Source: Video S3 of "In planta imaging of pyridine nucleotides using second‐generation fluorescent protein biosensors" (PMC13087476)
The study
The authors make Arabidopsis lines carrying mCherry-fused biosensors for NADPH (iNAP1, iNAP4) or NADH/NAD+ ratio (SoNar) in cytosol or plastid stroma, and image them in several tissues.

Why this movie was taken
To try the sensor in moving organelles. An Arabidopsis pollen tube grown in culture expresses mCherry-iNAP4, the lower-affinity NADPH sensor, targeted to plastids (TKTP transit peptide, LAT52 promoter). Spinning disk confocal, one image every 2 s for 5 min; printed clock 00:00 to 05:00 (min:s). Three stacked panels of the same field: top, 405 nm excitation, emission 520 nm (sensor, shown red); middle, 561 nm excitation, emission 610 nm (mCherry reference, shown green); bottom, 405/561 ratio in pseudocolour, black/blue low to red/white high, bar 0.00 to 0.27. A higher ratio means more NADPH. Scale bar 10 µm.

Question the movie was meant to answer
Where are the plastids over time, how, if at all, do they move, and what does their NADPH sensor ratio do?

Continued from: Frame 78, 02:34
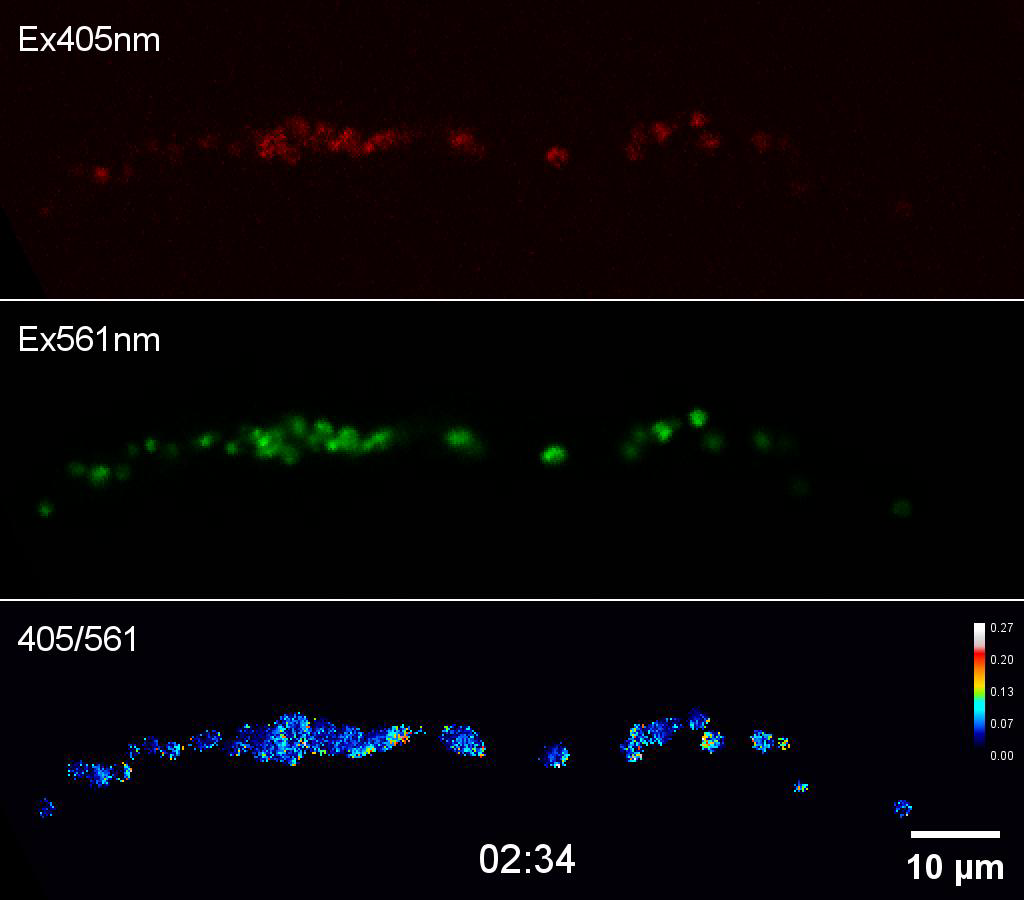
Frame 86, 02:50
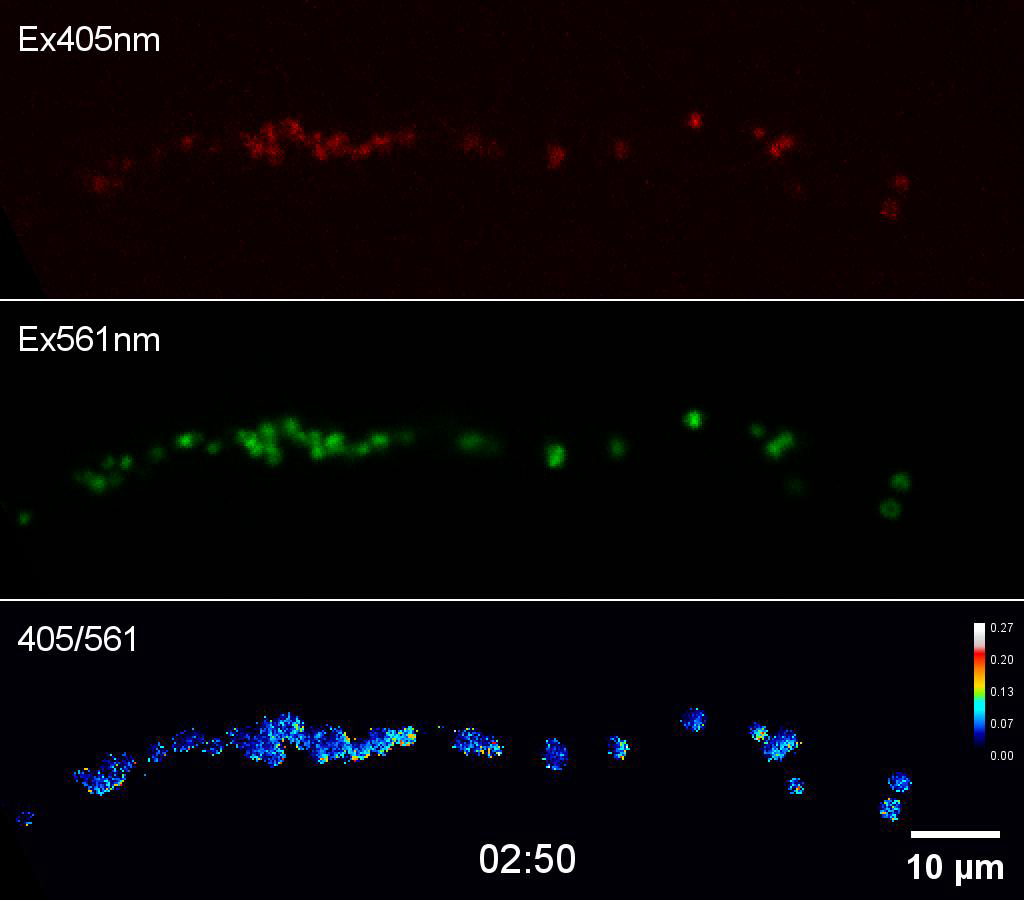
The plastid group that had been heading away from the crowd breaks up, because its members take opposite directions. One turns back at about 1.1 µm/s and pairs with the stalled plastid by 02:40. Another hesitates until 02:44, then retreats about 4 µm, while at least two continue outward past a bright plastid that stays put throughout. Within a few micrometres, then, plastids run both ways past a stationary one, so local flow cannot set their path; individual engagement with oppositely oriented actin, or release from it, remains the likelier cause.

Outward runs also end at different places. A plastid ahead of the rest slows and stops about 3 µm farther on by 02:38, and followers slow as they reach it. Another passes it side by side around 02:38 and travels about 20 µm at roughly 1.4 µm/s, slowing beside a nearly still distal plastid; its identity at the pass rests on its lateral position. The crowd's core shifts only about 1 µm.

The iNAP4 ratio stays low in outgoing, returning and parked plastids. The brightest plastids give the cleanest low values, supporting noise or background, not NADPH, behind the speckle in dim ones.

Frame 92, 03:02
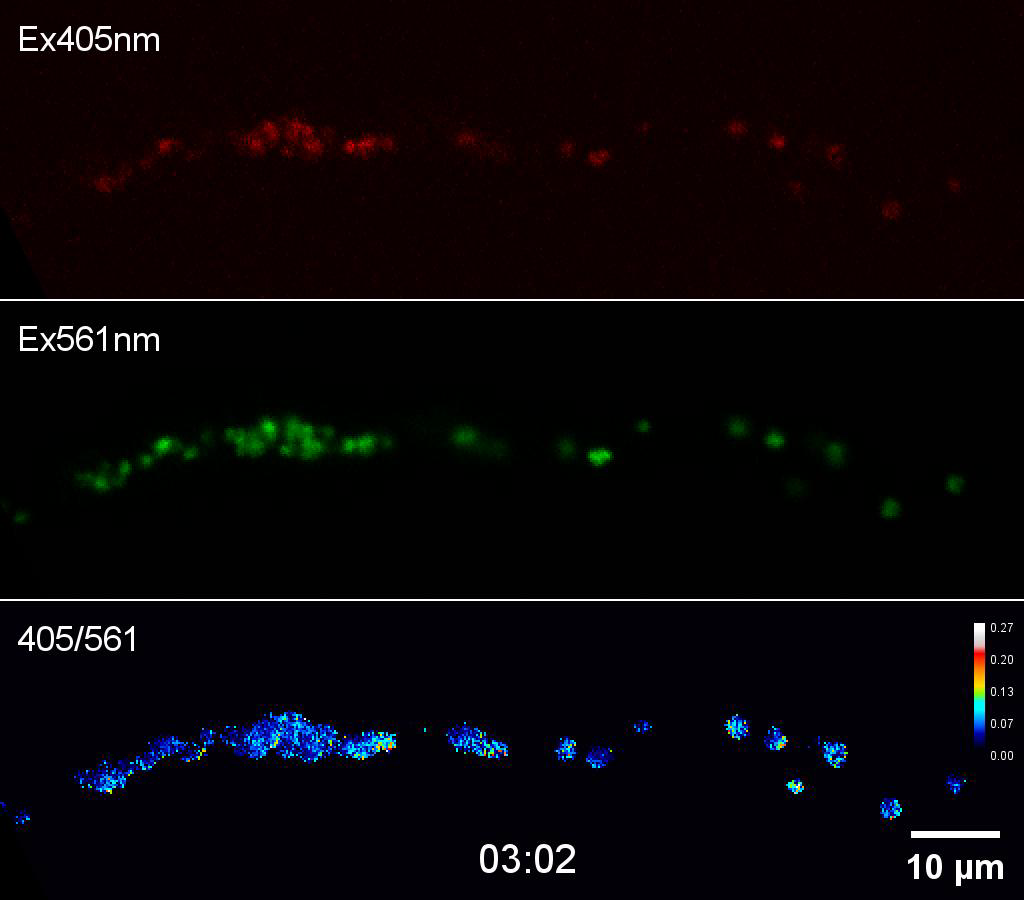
Transport here is two-way at close range, and parked plastids start moving again. Two small plastids turn back toward the crowd. One covers about 12 µm at roughly 1.2 µm/s, apparently passing a bright pair and merging with the faint group nearest the crowd. The other lingers until 02:54, then runs near 1.8 µm/s past the bright plastid that had been parked. That plastid now moves about 5 µm outward, mostly after 02:58, so its stop was a pause, probably motor release and re-engagement on actin rather than permanent anchoring.

Two close pairs also split. In each, one plastid advances 4–6 µm while its partner stays nearly in place or slips back. A distal plastid runs about 6 µm, then stops by 02:58. The crowd only rearranges locally, with its chain-side edge retracting about 2 µm.

The iNAP4 ratio stays low in restarting, reversing and parked plastids. Higher pixels persist mainly where mCherry is faint, so they remain poor evidence for NADPH change.

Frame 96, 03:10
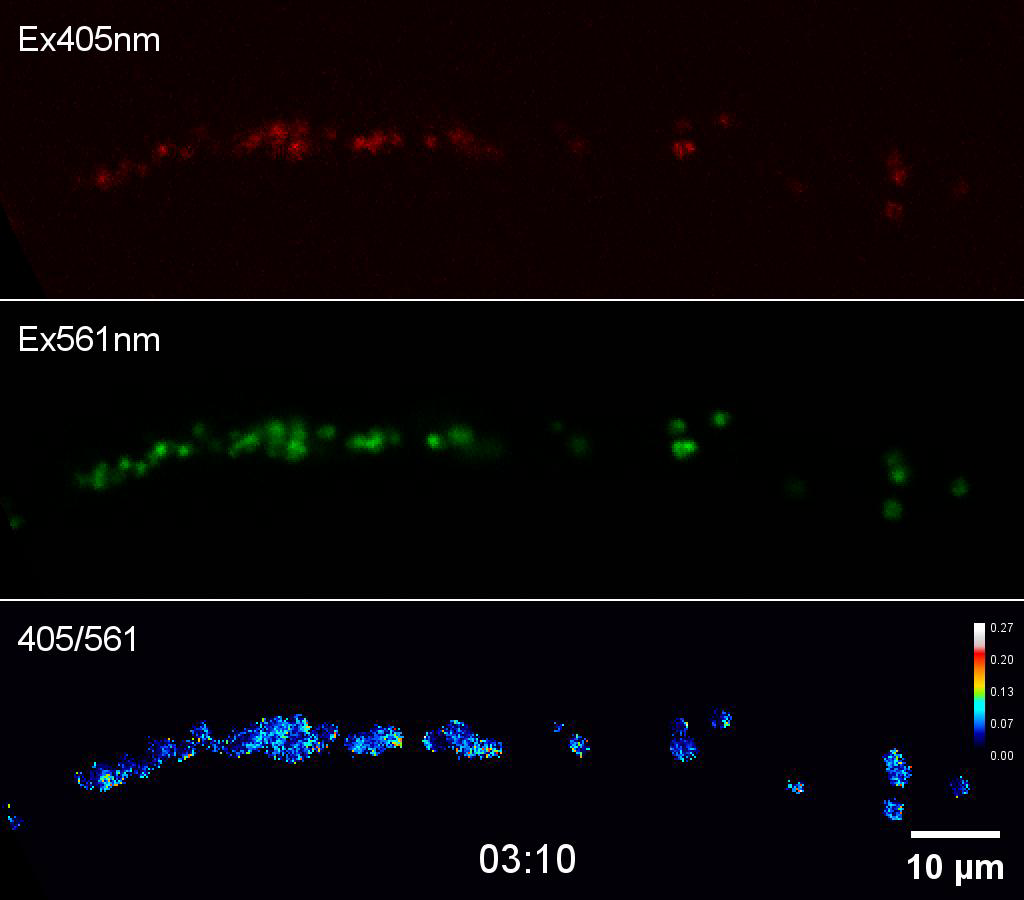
Plastids run past each other in opposite directions, so each is probably carried by its own myosin engagement on differently oriented actin. The bright plastid that had just split from its stalled partner travels about 9 µm outward at 1.2 µm/s. A small one passes it between 03:04 and 03:06, heading toward the crowd and accelerating to about 2.3 µm/s. Farther out, the plastid that had lately restarted outward draws together with an inward-moving one, and both then head inward, so its restart probably ends in a reversal. The leader speeds up and by 03:10 lies about 2 µm to the side of the bright outgoing one, consistent with separate tracks, though the pair may have exchanged places when they overlapped.

Another plastid and a dim follower move about 7–9 µm outward and bunch beside a parked plastid. Next to the crowd, an edge plastid detaches and crosses most of the gap, covering about 3 µm in the last 2 s, while the core only rearranges.

The iNAP4 ratio stays low whichever way plastids move. A high-ratio edge on the dim follower at 03:08 vanishes by 03:10, so it is probably noise or movement between exposures.

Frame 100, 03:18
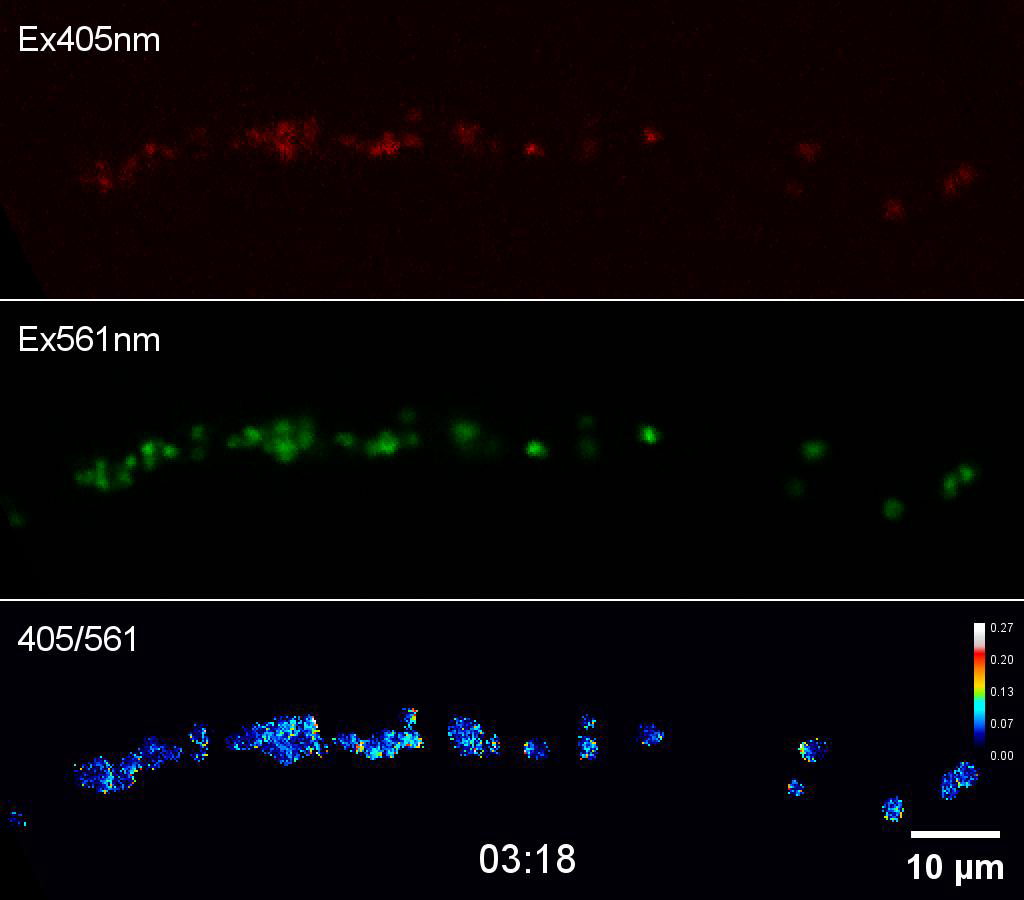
Plastids now use the whole stretch beyond the crowd as a two-way route, with each direction keeping mostly to its own side of the tube. The bright plastid that was heading outward covers about 14.5 µm, accelerating from about 1 to nearly 3 µm/s, while two others move 8 and 10 µm inward past it. Nearer the crowd, the detached edge plastid travels 11 µm outward past a stationary neighbour. A small dim one, probably a single plastid throughout, runs about 17 µm inward at 2 µm/s and reaches the crowd, crossing it some 4–5 µm to the side. Inward runners now share one flank, which suggests separate actin lanes, though actin remains unlabelled. Yet the pair that ran outward around 01:50 used this same flank, so such lanes are temporary, or each flank holds actin of both polarities.

The distal bunch moves on about 7 µm, leaving its parked neighbour behind; the crowd's core only rearranges.

The iNAP4 ratio stays low. The fastest plastid's high trailing edge probably reflects movement between exposures, because the sensor image lags slightly behind mCherry in plastids travelling either way.

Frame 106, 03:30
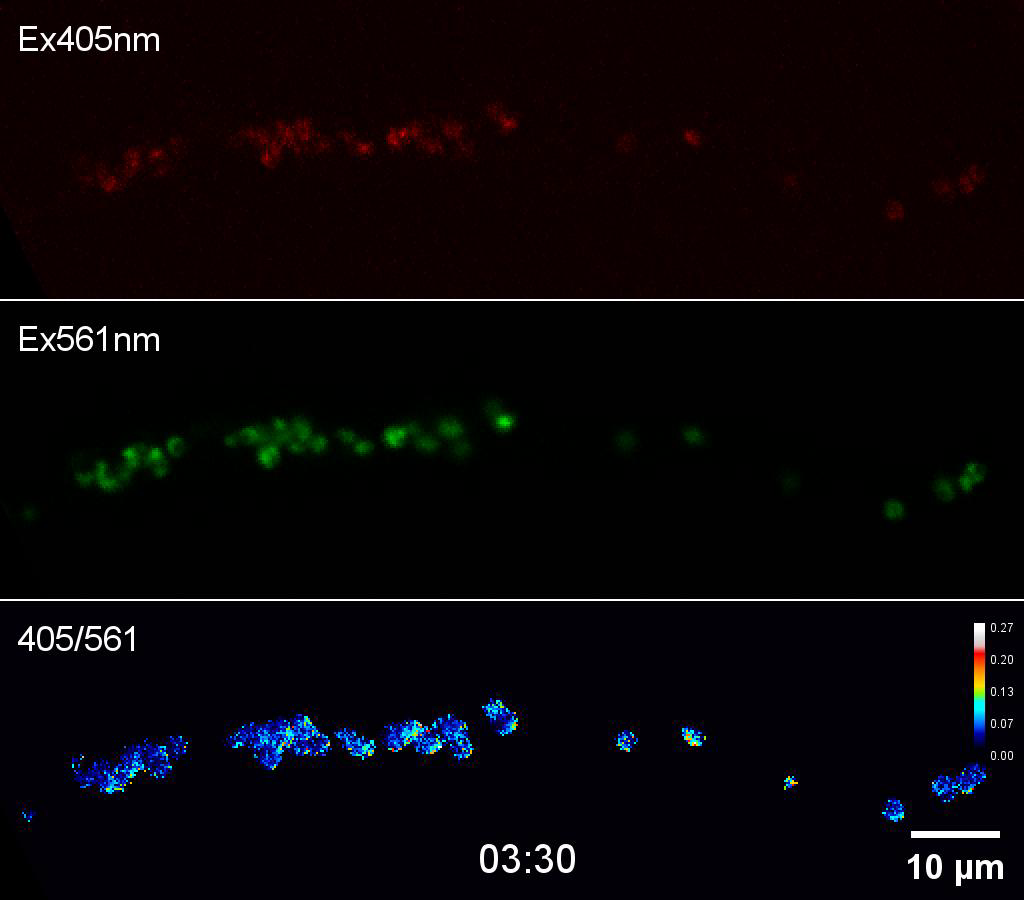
The plastids still keep to two opposed lanes, although earlier outward runs on what is now the inward flank mean this need not reflect fixed actin cables of single polarity. Between 03:18 and 03:24, the detached former edge plastid runs outward while two others pass it inward, offset about 2 µm toward the flank used by the recent inward runners. The outgoing plastid covers about 18 µm at 1.5 µm/s, dimming probably as it leaves focus. The trailing inward plastid accelerates to nearly 3 µm/s, catches its leader by 03:26, and both slow beside the chain. A small plastid runs about 10 µm inward and blends into the crowd by 03:24.

Distally, the fast outgoing plastid travels about 15 µm, slowing from 2.4 µm/s to a stop beside a pair; the plastid it passes never moves, so myosin engagement differs between neighbours.

The iNAP4 ratio stays low. The fast plastid's high trailing edge is gone once it parks, supporting movement between exposures rather than NADPH as its cause.

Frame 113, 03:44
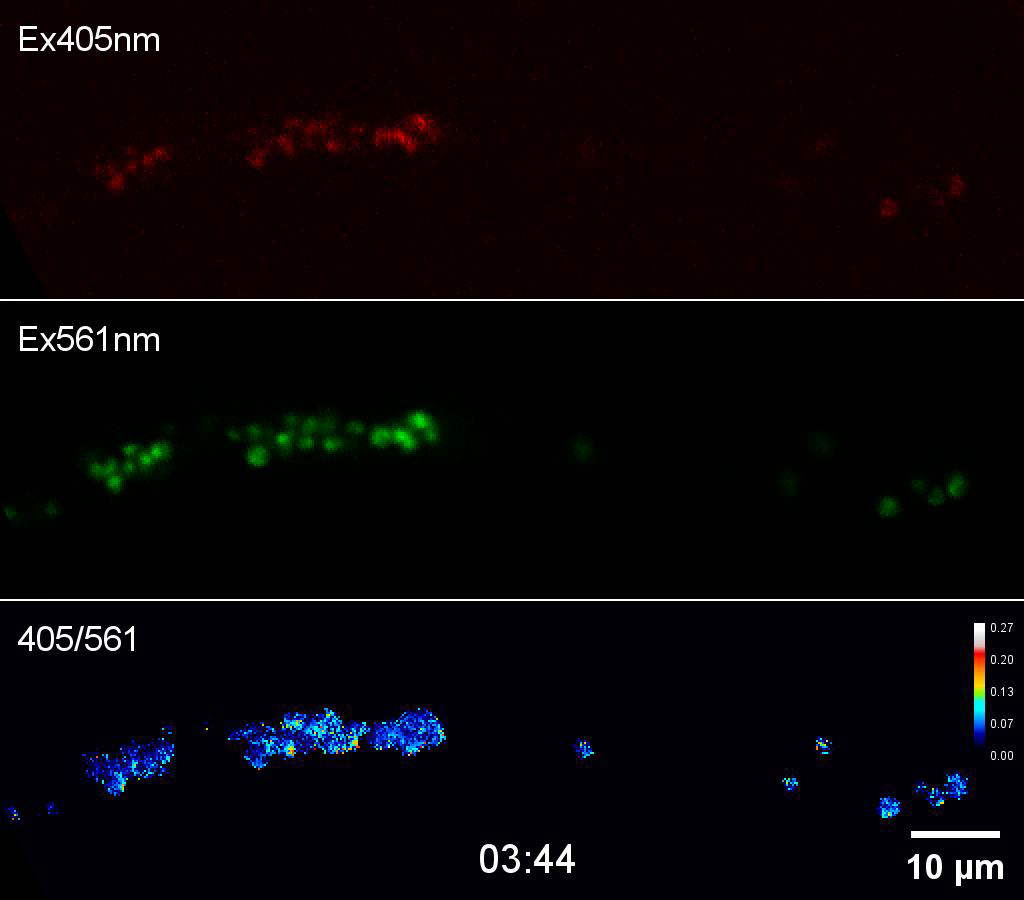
Plastids now bunch into a compact mass on the chain side of the crowd. The bright pair at the chain's outer end travels about 9 µm inward, near 0.6 µm/s at first and then somewhat faster, and merges with the chain by 03:40. The chain itself shifts about 2 µm inward and the gaps to the crowd close, as if arriving plastids pile up behind slower ones.

Beyond it, one dim plastid moves about 3 µm outward, hesitates around 03:34–03:36, then returns about 8 µm at 1 µm/s. It drifts only about 1 µm sideways, so a lane change is possible but unproven; this suits release from one actin cable and capture by another. Its neighbour runs outward about 14 µm, peaking near 2 µm/s, and slows as it passes a plastid that stays parked.

The compact mass keeps a low iNAP4 ratio despite stronger mCherry, so crowding brings no detectable NADPH change.

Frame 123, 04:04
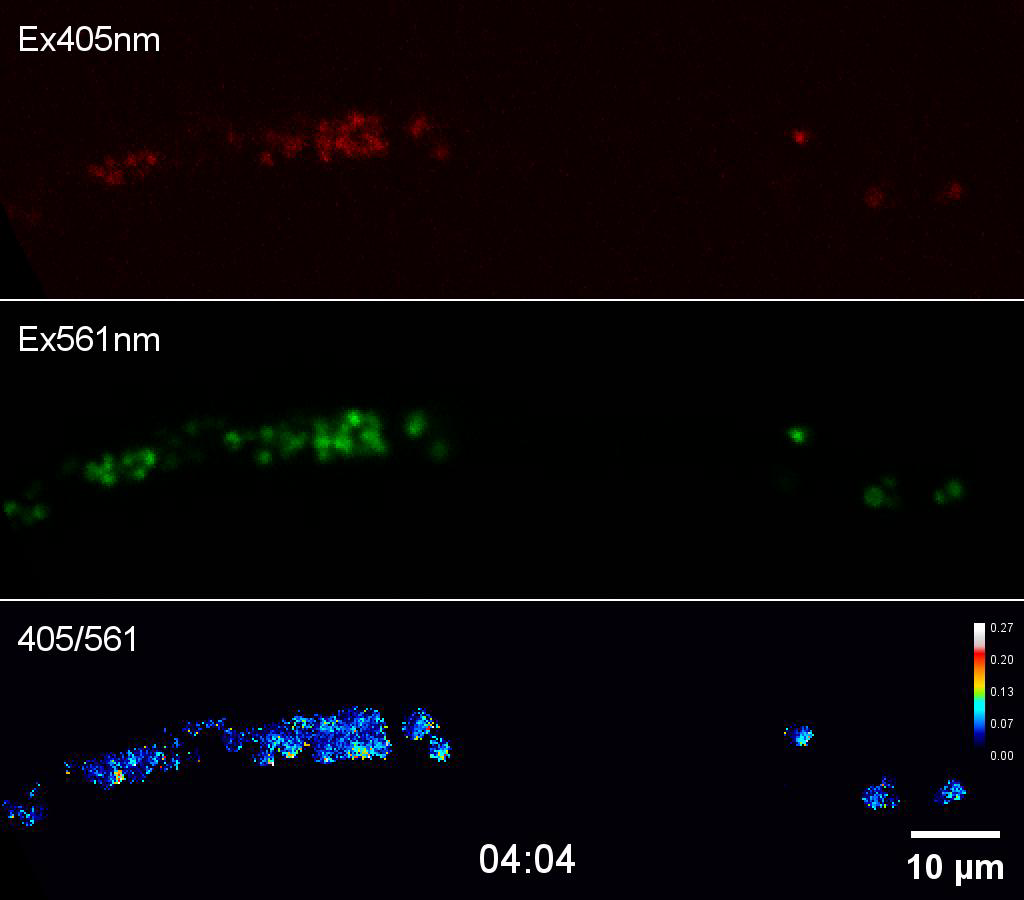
Plastid traffic now favours the inward direction, toward the crowd. The solitary plastid beyond the compact mass covers about 16 µm in stop-and-go steps, running near 1.5 µm/s, slowing briefly around 03:48–03:50, then running again. It brakes after 03:54 and stops by 04:00 at the mass's outer edge. Meanwhile the mass itself packs farther into the crowd, at about 0.6 µm/s from 03:58, but one edge plastid stays behind and a gap of about 2 µm opens. Arrivals therefore stop without being pushed on, probably because each depends on its own myosin engagement.

Distally, a dim plastid moves about 6 µm outward, reverses near 03:50 and returns about 9 µm, which fits recapture by actin of opposite polarity. Two small plastids also leave the distal bunch and creep 3–4 µm inward by 03:56, gathering around a parked plastid and halting there.

As the returning plastid brightens, probably by coming into focus, its speckled ratio settles to a low value, supporting noise rather than NADPH in dim plastids. Packed and parked plastids stay low too.

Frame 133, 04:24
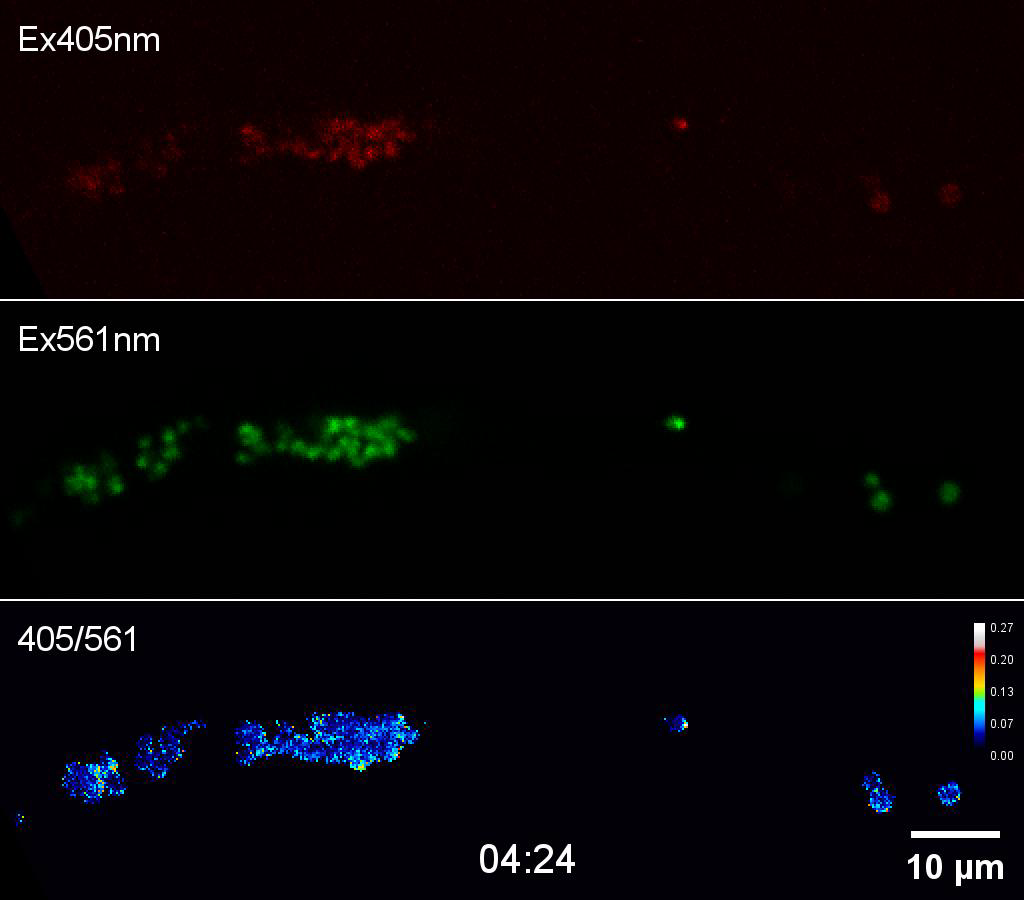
The crowd is loosening at one end while closing up at the other, so inward traffic no longer governs the whole group. On the chain side, the two plastids left behind shift about 2–3 µm inward and the compact mass spreads slightly toward them, closing the gap by about 04:18. At the far end, a bright cluster creeps about 3 µm away and neighbouring dim plastids come into focus, while those beside the mass shift inward by 1–2 µm. The resulting gap of about 4 µm has plastids parting on both sides, which fits myosin pull on oppositely oriented actin rather than drift.

A solitary plastid approaches from outside, covering about 14 µm: it slows to roughly 0.2 µm/s between 04:10 and 04:14, then accelerates to about 1.4 µm/s. Distal plastids stay parked, so engagement still differs between plastids.

The iNAP4 ratio stays mostly low. The runner's high edge is again trailing, as expected from movement between exposures; a slightly higher patch in the departing cluster cannot be assigned to any one plastid.

